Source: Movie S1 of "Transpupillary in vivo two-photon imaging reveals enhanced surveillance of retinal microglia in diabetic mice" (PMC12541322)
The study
The authors image the retina of living, anaesthetised, head-fixed mice through the pupil, using a custom contact lens and a long-working-distance glycerin immersion objective (x20, NA 1.0) without adaptive optics. They use it to compare retinal microglia in control and diabetic mice, and to test a diabetes drug.

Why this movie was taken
It is part of the basic demonstration of the imaging method, in a control (non-diabetic) Cx3cr1 GFP/+ mouse under isoflurane. Green is GFP in microglia (one copy of the Cx3cr1 gene is replaced by GFP). Red is Evans blue, a dye injected intraperitoneally to show blood vessels; yellow is where green and red overlap. The paper describes imaging at a fixed depth rather than as a z-stack. One image every 4 s for 30 min; the clock at top left is min:s. The inset at top right enlarges the area in the small white rectangle. No scale bar is shown in the movie frames.

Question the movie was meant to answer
Can individual microglia and their processes be followed through the pupil in a living retina, and what, if anything, do the processes do over half an hour, including around blood vessels?

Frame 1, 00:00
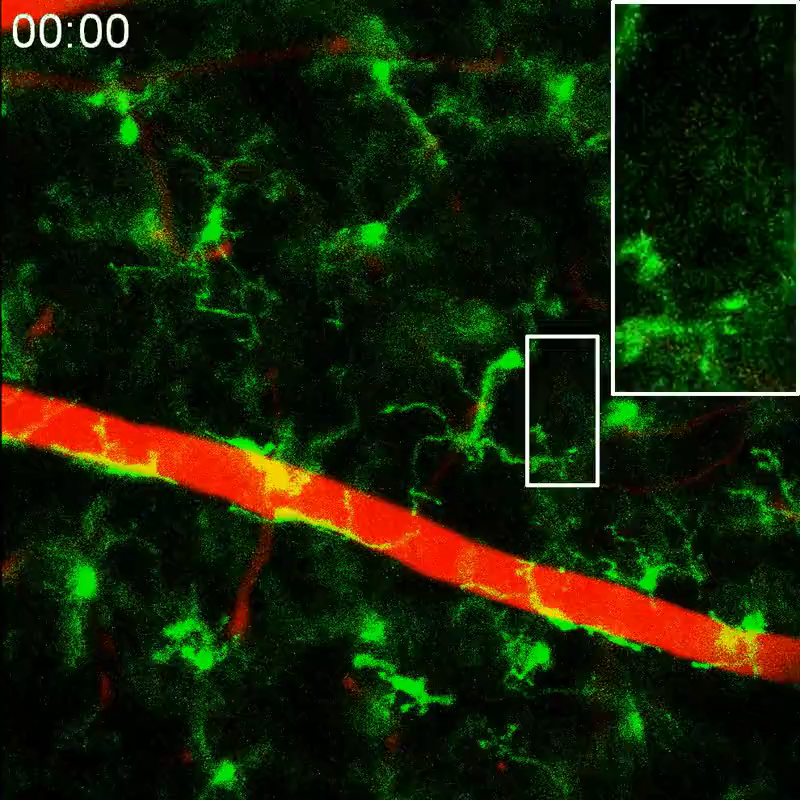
Microglia, the retina's resident immune cells, are spread through the tissue around a large blood vessel and its finer branches. GFP from the Cx3cr1 locus fills their somata and processes, while Evans blue, which binds plasma albumin, marks the vessel lumen. In other work, the somata of such cells stay nearly still while actin-driven processes extend and retract, sampling neurons, synapses and vessels, and steering toward ATP released by damage. Isoflurane can alter this surveillance, so the movie will show anaesthetised behaviour.

At the start the cells look ramified and spaced apart, many with slender, branched arbors, as expected of a healthy retina; the stubbier or hazier ones may simply lie partly outside the single focal plane. Several GFP-positive processes run along the large vessel's wall and cross it, where the two signals overlap. These probably lie against the wall rather than inside the lumen, and some could belong to perivascular macrophages, which also express Cx3cr1. Evans blue shows no obvious leak, consistent with an intact blood–retina barrier.

The enlarged area is mostly free of bright processes, with short branches near its lower end, probably from the elongated neighbouring microglia. Whether they will explore that space, a single frame cannot say.

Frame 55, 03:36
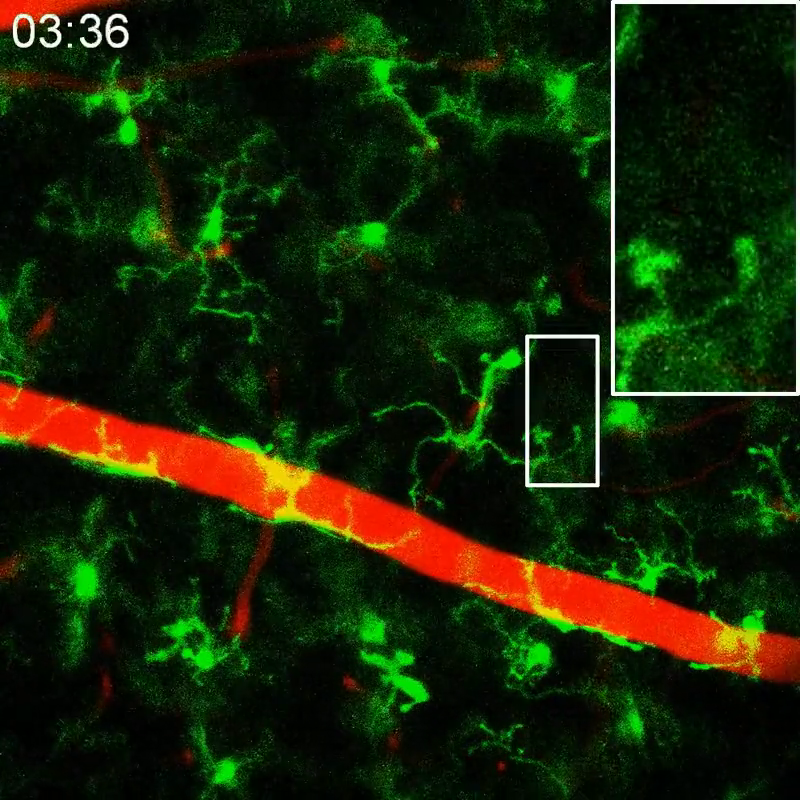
The microglia are actively surveying: their arbors are remodelling within minutes while their somata hold position. In the enlarged area, one branch forks, loses a short side twig, then sends a process into the empty space. It advances fastest between about 00:36 and 02:24, then nearly stalls with a swollen tip on a thinned stalk. Its base meets an arm of the elongated neighbouring cell, supporting the earlier guess about its origin. Actin polymerisation probably drives the tip forward, with cytoplasm collecting in the bulb, though part of the stalk may be leaving the focal plane. The adjacent branch keeps its place but its end broadens.

The blunt, thick-armed cell below the large vessel also reshapes its lobes. On that vessel, the GFP-positive cell sends an arm across the vessel face and by about 02:30 bridges the gap to the process along the opposite wall, so vessel-associated cells are motile too. Whether the two fuse visually or truly touch, one plane cannot say. Nothing shows processes gathering at one site or dye leakage, which favours routine scanning over a response to injury.

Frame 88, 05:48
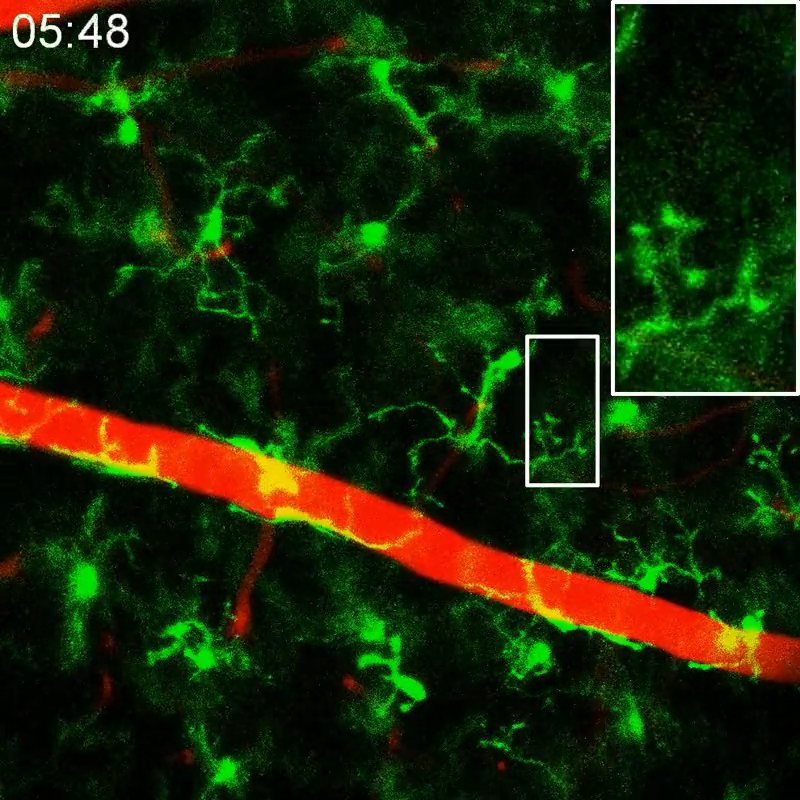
The microglia keep surveying by redistributing growth: a stalled process puts out a new side twig while its neighbour, quiet until now, sprouts new tips. In the enlarged area, the broadened end of that neighbouring branch proves to have been a staging point. By about 04:00 it sends out a bud, which becomes a stalked bulb by 04:40 and flattens into a crossbar by 05:28. A second, lower twig appears late and ends in a small knob by 05:48. The earlier pioneer advances no further; its thinned stalk fills in, its far end narrows, and a bulb emerges at its bend after about 05:04. The refilling weakens the idea that the stalk was thinning away, and focus may contribute. Local actin nucleation probably starts these buds, so one arbor can probe several directions at once.

The somata stay put. On the large vessel, the cell's bridge to the opposite wall holds for about two and a half minutes in all, then parts between about 05:04 and 05:28, so contacts along the vessel can be brief. The blunt cell's lobes also change shape. Nothing gathers at one site and Evans blue shows no leak, so routine scanning still fits best.

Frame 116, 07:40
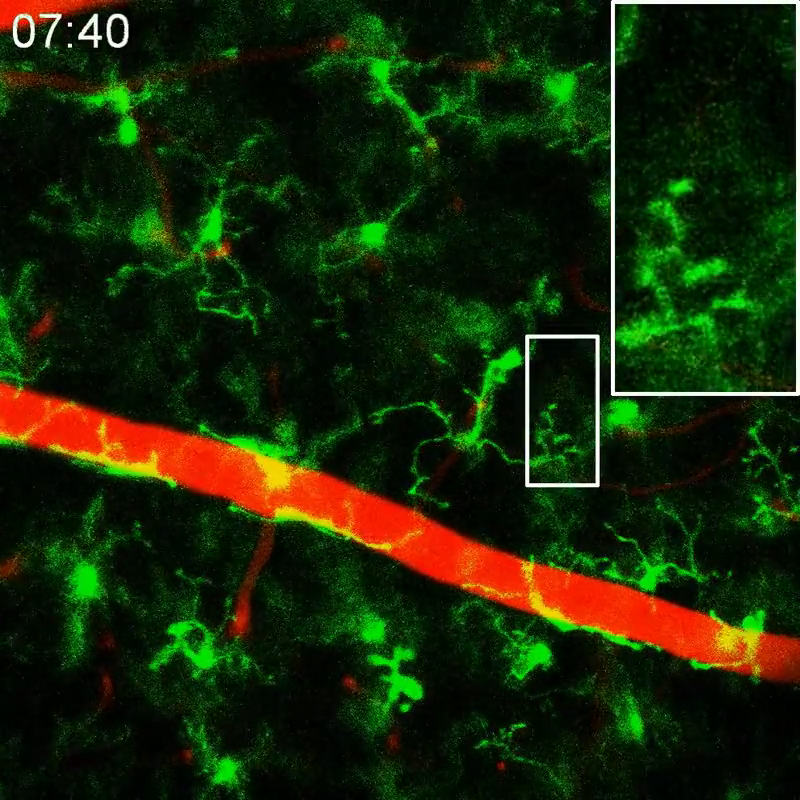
The microglia now pair growth with withdrawal, so the arbor shifts the ground it samples rather than simply enlarging. In the enlarged area the pioneer process gives way: the bulb at its bend spreads into a short fork by about 06:24, then its upright arm collapses and the rest shortens and flattens by 07:40. Meanwhile the neighbouring branch takes the lead. Its crossbar splits into prongs; from about 06:44 one climbs further into the empty space while its side prong shrinks away, and the lower twig's knob lengthens into a rod. A bud beneath the main branch swells, then is largely gone by 07:40. Competition for a shared pool of actin and membrane could explain this trade-off, though tips can also leave the focal plane.

The blunt cell keeps its large lower lobe while its upper arms shorten and a new short arm appears opposite them by about 07:16. On the large vessel, the cell that had bridged the vessel face draws its edge back further and the gap stays open. Somata remain in place, and tips still advance and withdraw without converging, as in undirected scanning.

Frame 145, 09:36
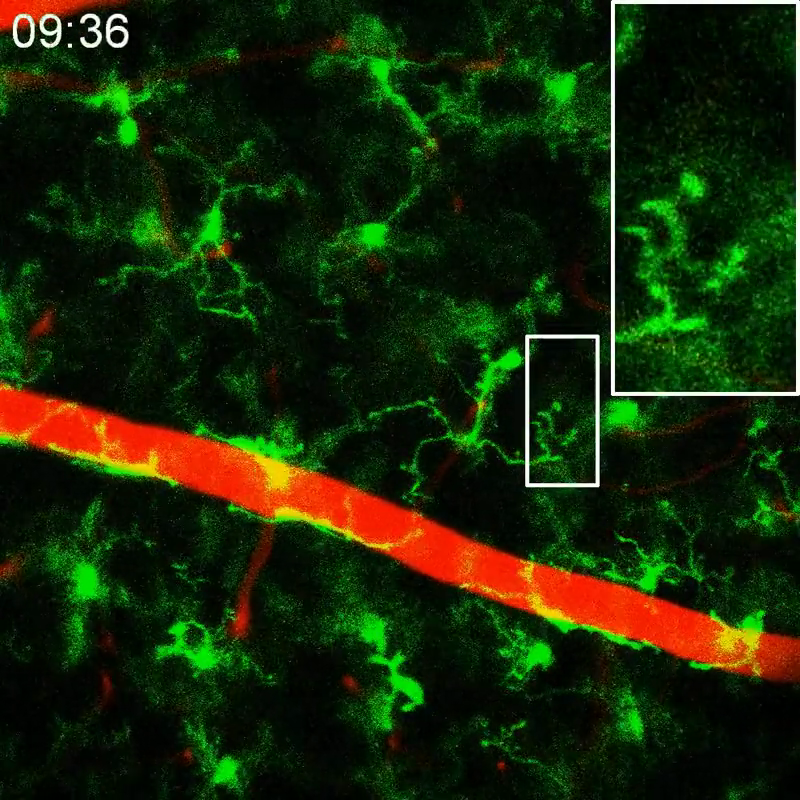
The microglia go on trading one direction of search for another. In the enlarged area, the pioneer process first rallies, its end tilting upward around 08:00, then withdraws between about 08:20 and 08:56 and stays as a short, thicker stub. Meanwhile the leading branch stops climbing: its tip rounds into a bulb and holds its distance, while two twigs reach sideways from below it, one emerging by about 08:40 and the other curling out by 09:36. The lower twig broadens at its end by 08:56, then turns and stretches obliquely into the empty space, its link to the branch fading, probably because that part leaves the focal plane. Renewed sprouting beside a stalled tip fits actin growth being started locally along the branch. Withdrawal alongside growth is compatible with a shared supply, but does not prove it.

The blunt cell loses the short lobe at its neck, pushes a small tip out of its large lower lobe by 08:36, then curls that end into a hook by about 09:36, so its outgrowths are temporary too. A ramified cell above the large vessel shortens its long upper process. Somata stay put, and no common target appears.

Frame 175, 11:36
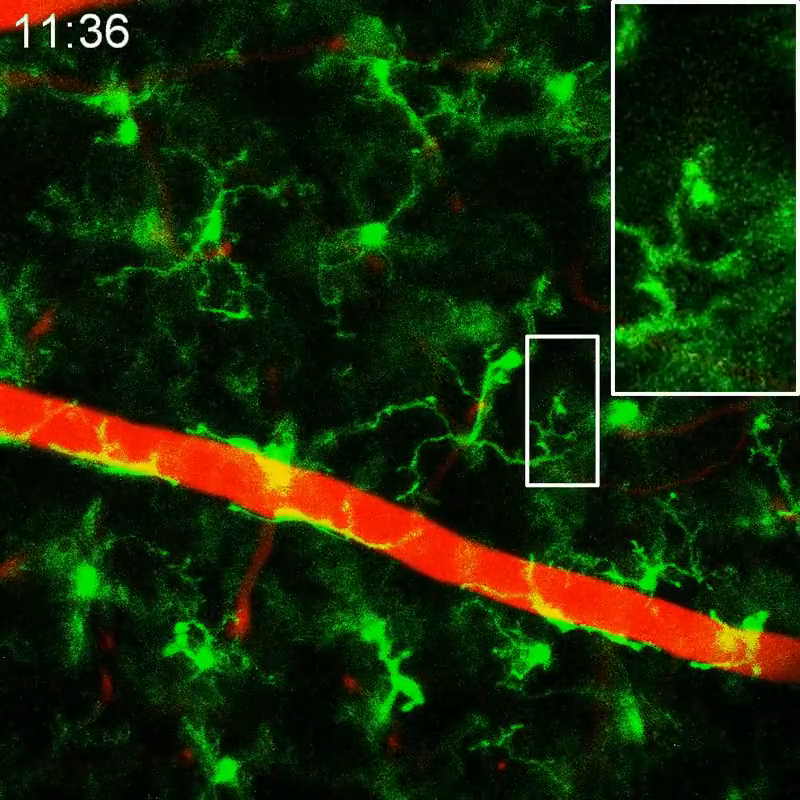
The microglia put one twig back into the branch while extending another, so the arbor keeps its reach but changes direction. In the enlarged area, the curled upper side twig shrinks into the leading branch by about 10:16, while the twig below it lengthens away from the empty space. The leading tip, stalled earlier, swells from about 10:36 on a thinning stalk, splits into two lobes by 11:16, and sends a finer point further into the empty space by 11:36. Cytoplasm probably gathers in the bulb before actin pushes out a new tip, much as the pioneer's bulb formed.

The oblique lower twig regains a clear link to the branch by 10:36, which supports the idea that the link had only left focus; its end then thins and dims. The pioneer's stub fades and becomes ragged, through withdrawal or a change of depth.

The blunt cell keeps its curled lower lobe, and short spurs stand out on its neck around 11:00, so it reshapes its upper end while the hook persists. Somata stay put, and nothing converges on the large vessel.

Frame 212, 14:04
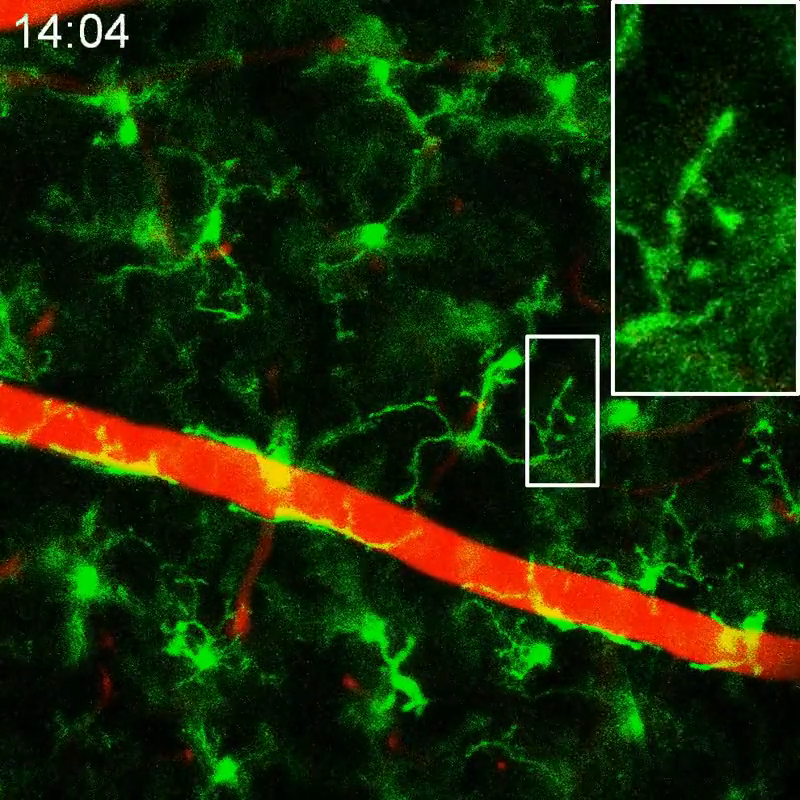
The microglia settle on one direction of search: the leading branch turns its exploratory fork into a dominant process. In the enlarged area, the two-lobed tip opens into a fork by 12:00. The fine upper arm thickens before it lengthens, then advances steadily from about 12:24 and reaches its furthest point yet in the empty space by 14:04. The side arm narrows at its neck until its bulb looks detached by about 13:40. A fine bridge below detection or outside the focal plane is likelier than true severing. Cytoplasm and actin assembly probably now favour the upper arm.

Lower down, the oblique twig fades, leaving an isolated spot by 14:04. At the base, near the pioneer's ragged stub, a slender twig grows out sideways by 12:24 and then persists, so a site of withdrawal can sprout again.

The blunt cell replaces its hooked lobes with straighter prongs. Somata remain in place, and processes extend without a shared target.

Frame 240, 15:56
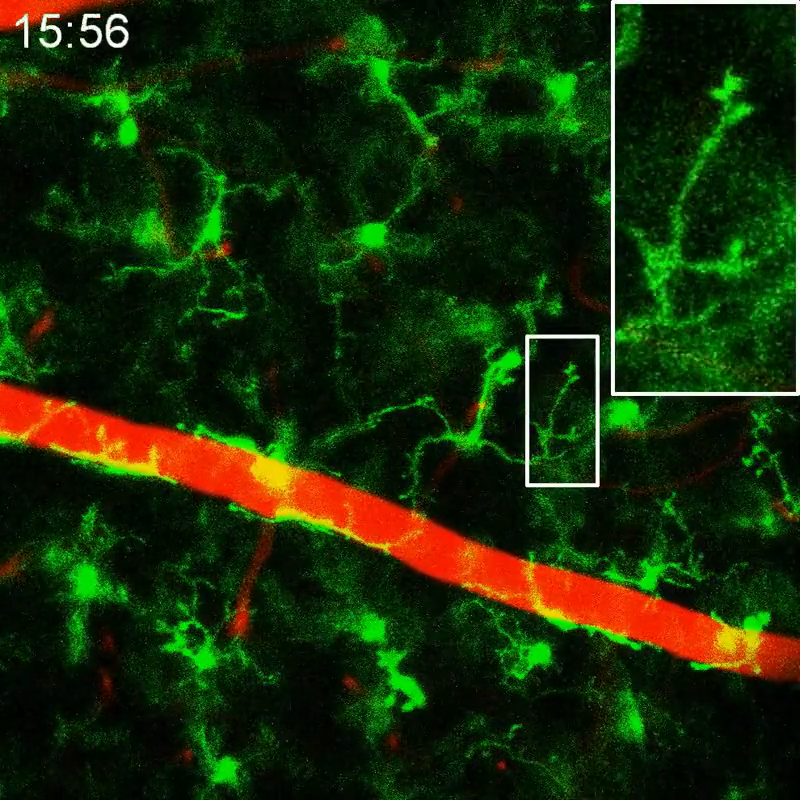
The microglia recover one side arm into the branch while advancing at the tip, so a probe is abandoned without stopping the search. In the enlarged area, a fine bridge to the apparently detached bulb reappears by 14:24, supporting the earlier view that it was never severed. The bulb then shrinks, its arm thins to a thread by 15:20, and it is gone by 15:56, most likely withdrawn. The leading tip gains little ground until it broadens at 15:00. It then forks by 15:36, and one arm pushes further and splits by 15:56 as the shaft slims, perhaps because cytoplasm moves forward while actin builds new tips.

The isolated lower spot regains its stalk by 14:24 and grows an upturned, branched end, so that twig too had probably only left focus. The basal twig did not simply persist: it nearly vanishes by 15:00, then returns.

The blunt cell's prongs round into compact lobes. Somata stay put, without convergence or visible dye leakage.

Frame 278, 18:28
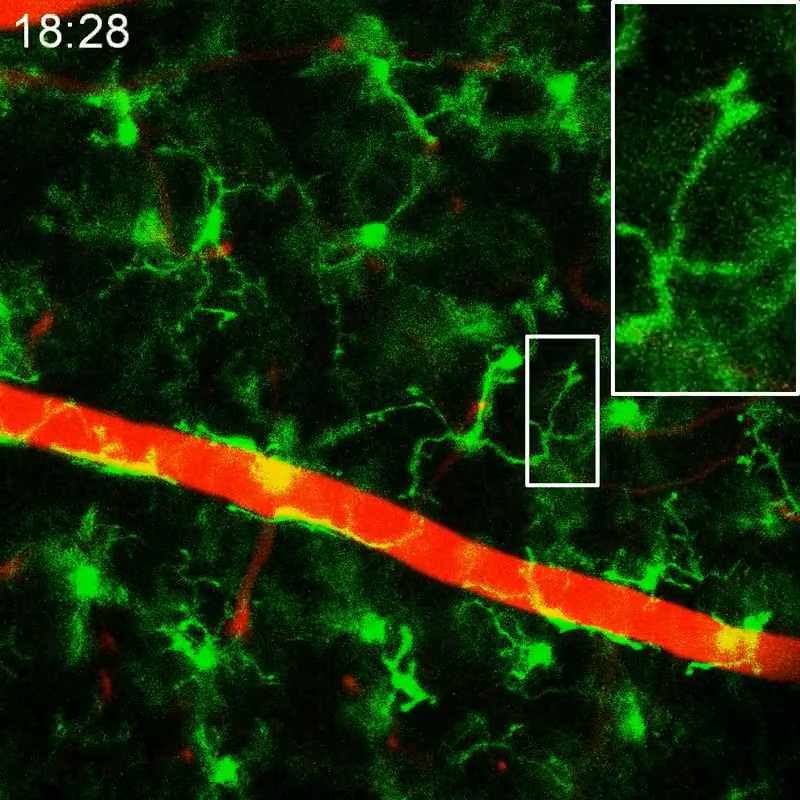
The microglia stop advancing and redistribute their probes around a stalled tip. In the enlarged area, the leading branch holds its distance while its end is reshaped. A side prong appears by 16:48, joins into a crossbar by 17:12, then shrinks and stays faint. The arm on the other side broadens into a wedge, leaving an uneven fork by 18:28. Lower down, the lateral twig loses its upturned prong between about 16:48 and 17:36 and stays straight, while the basal twig withdraws by 16:48. On the opposite side of the junction, a short stub lengthens into an arched twig, mostly after 16:48, reaching away from the empty space. The branch base also thickens where it meets the neighbouring cell's arm, perhaps because cytoplasm from withdrawn twigs gathers there, although a depth shift could look similar.

The blunt cell exchanges compact lobes for slender prongs, repeating its earlier cycle. Somata stay put, with no shared target and no visible Evans blue leak, so undirected scanning remains the best reading.

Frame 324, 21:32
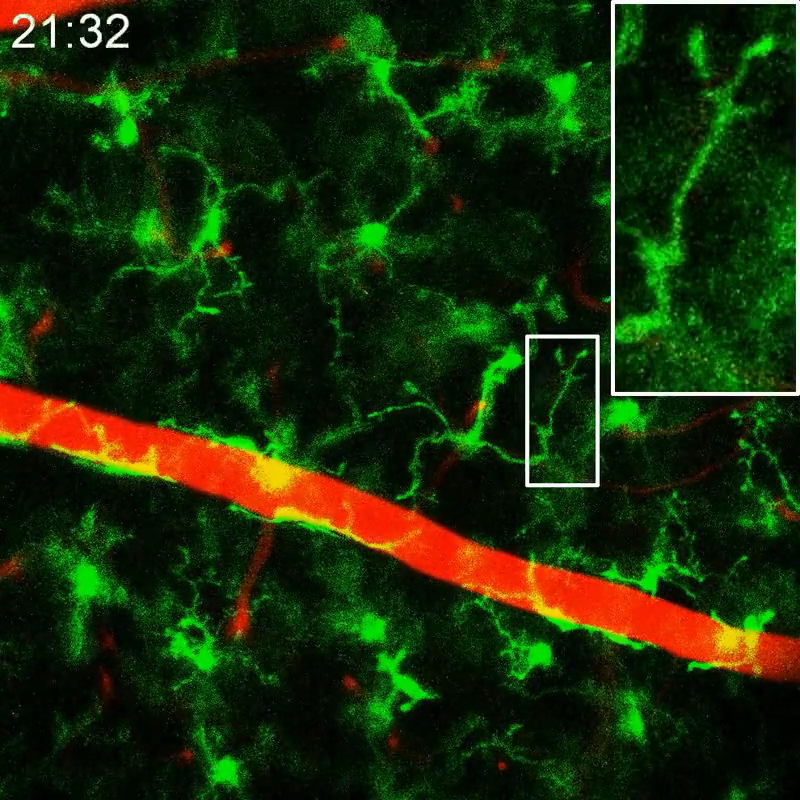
The microglia resume the search that had stalled: the leading branch splits its effort into two arms and passes its earlier reach, while probes nearer its base withdraw. In the enlarged area, the uneven fork becomes a crown of short prongs by 19:28. One arm then thins, lengthens and carries a bulbous tip to the branch's furthest point yet by 21:32. The opposite arm swells into a bulb and elongates into a rod, its link to the shaft now faint, probably thin or out of focus as before. The prong below them stays short.

The lateral twig shortens and curls by 19:00 and is gone by 20:00. A basal bud appears around 19:28 and is also lost, and the arched twig dwindles to a thread as the junction thickens. Actin and membrane may be shifting from these twigs to the tips, but timing alone cannot show that.

The blunt cell rounds its slender prongs into thicker lobes again. Somata stay put, with no convergence or visible dye leakage.

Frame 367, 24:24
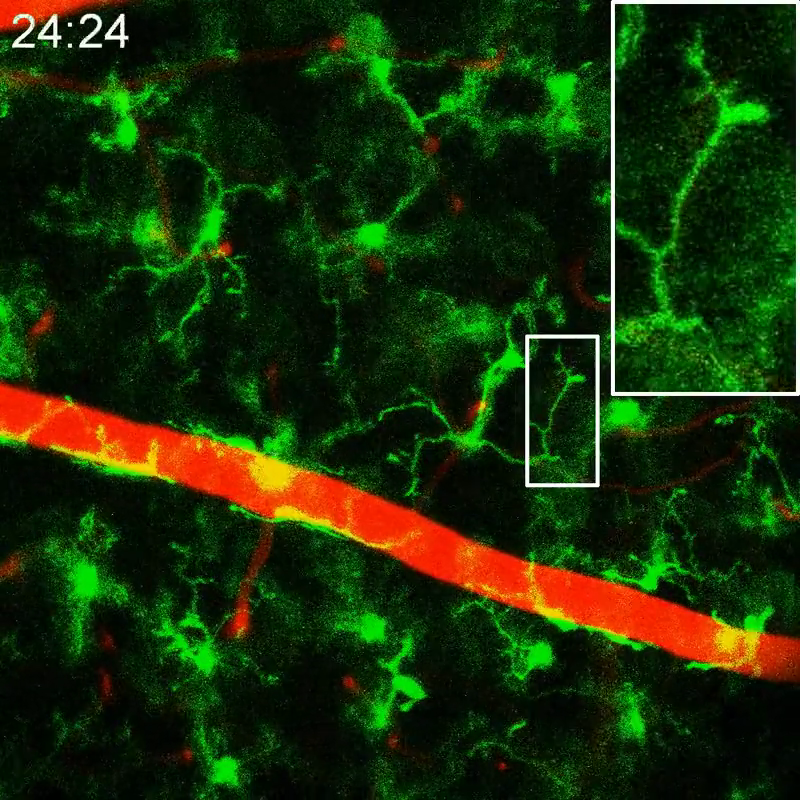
The microglia lose one of two long arms but keep most of their reach with the other, while shifting material into a side arm. In the enlarged area, the longest arm edges to its furthest point around 22:24, is a thread by 23:08 and is gone by 23:28. The opposite arm shows a clear link to the shaft by about 22:04, supporting the view that its link had only been thin or out of focus. At 24:24 it still reaches about 93% of the lost arm's greatest distance from the branch base, although its rod-like end contracts into a pointed bulb and then thins. The shaft thickens just below the fork from 23:28 to 23:56. By 24:24 it slims as the short side prong becomes a thick club, as if a bolus of cytoplasm moved into the prong, with actin probably extending it.

The swollen junction slims into a clean fork as the arched twig, nearly lost earlier, regrows by 23:56. The basal bud appears at 22:00, retracts, then returns.

The elongated neighbour sends a slender process up from its far end, visible by 23:28 and longer by 24:24, and its arm facing the large vessel sprouts knobs sideways from about 23:32. The blunt cell regains thinner prongs. Somata hold position, and these local reversals show no shared target.

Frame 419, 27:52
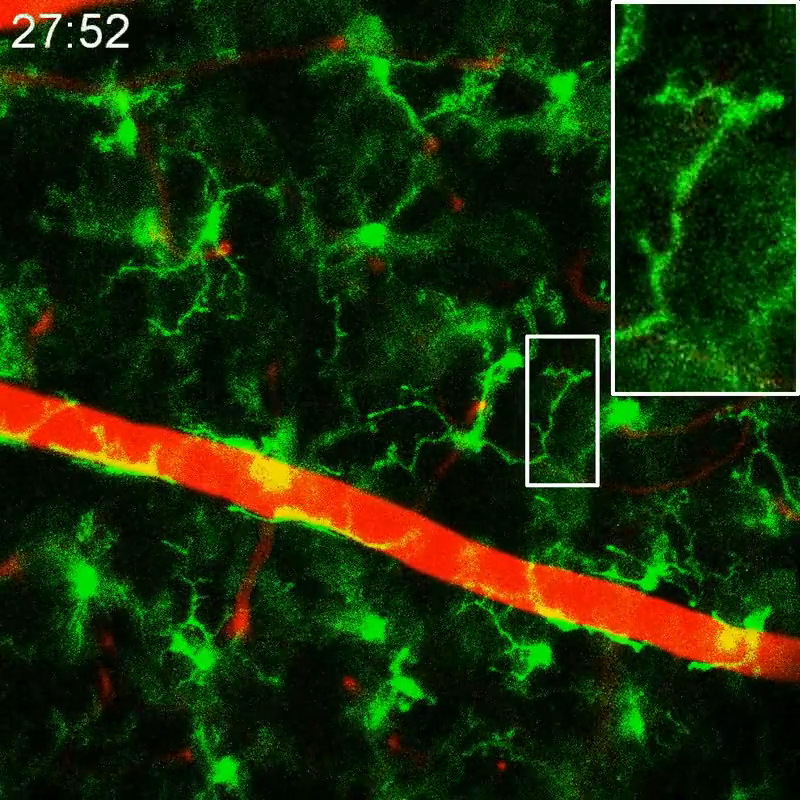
The microglia abandon the forward probe and widen the search sideways, turning an uneven fork into two opposed arms. In the enlarged area, the upper arm shortens by about 25:12 and stays as a thread until about 26:28. Beside it, a short spur at the fork grows into a thick arm by 25:32 and carries a bulb by 26:08; since both are visible together, the new arm sprouts rather than swinging out of the old one. A slender forward prong also rises from the fork by 26:04 but is nearly gone by 27:52. The opposite club stretches and slims into a longer arm with a small knob by 27:52. Cytoplasm stored in the club probably feeds this extension as actin builds the tip, though the shaft also thickens midway by 27:52, so material is not moving only outward.

Near the base, the bud is lost between 25:32 and 26:08 as the junction thickens, and the arched twig shrinks to a stub, partly rallies at 27:16, then shortens again. The elongated neighbour's new upward process also loses length or focus. Its arm facing the large vessel draws its end away from the vessel margin by about 26:44 while the knobbed side branch expands, so probes beside the vessel turn over too.

The blunt cell loses one prong of its upper fork, leaving a single arm whose end changes shape. Somata hold position, with no visible Evans blue leak, so scanning still looks undirected.

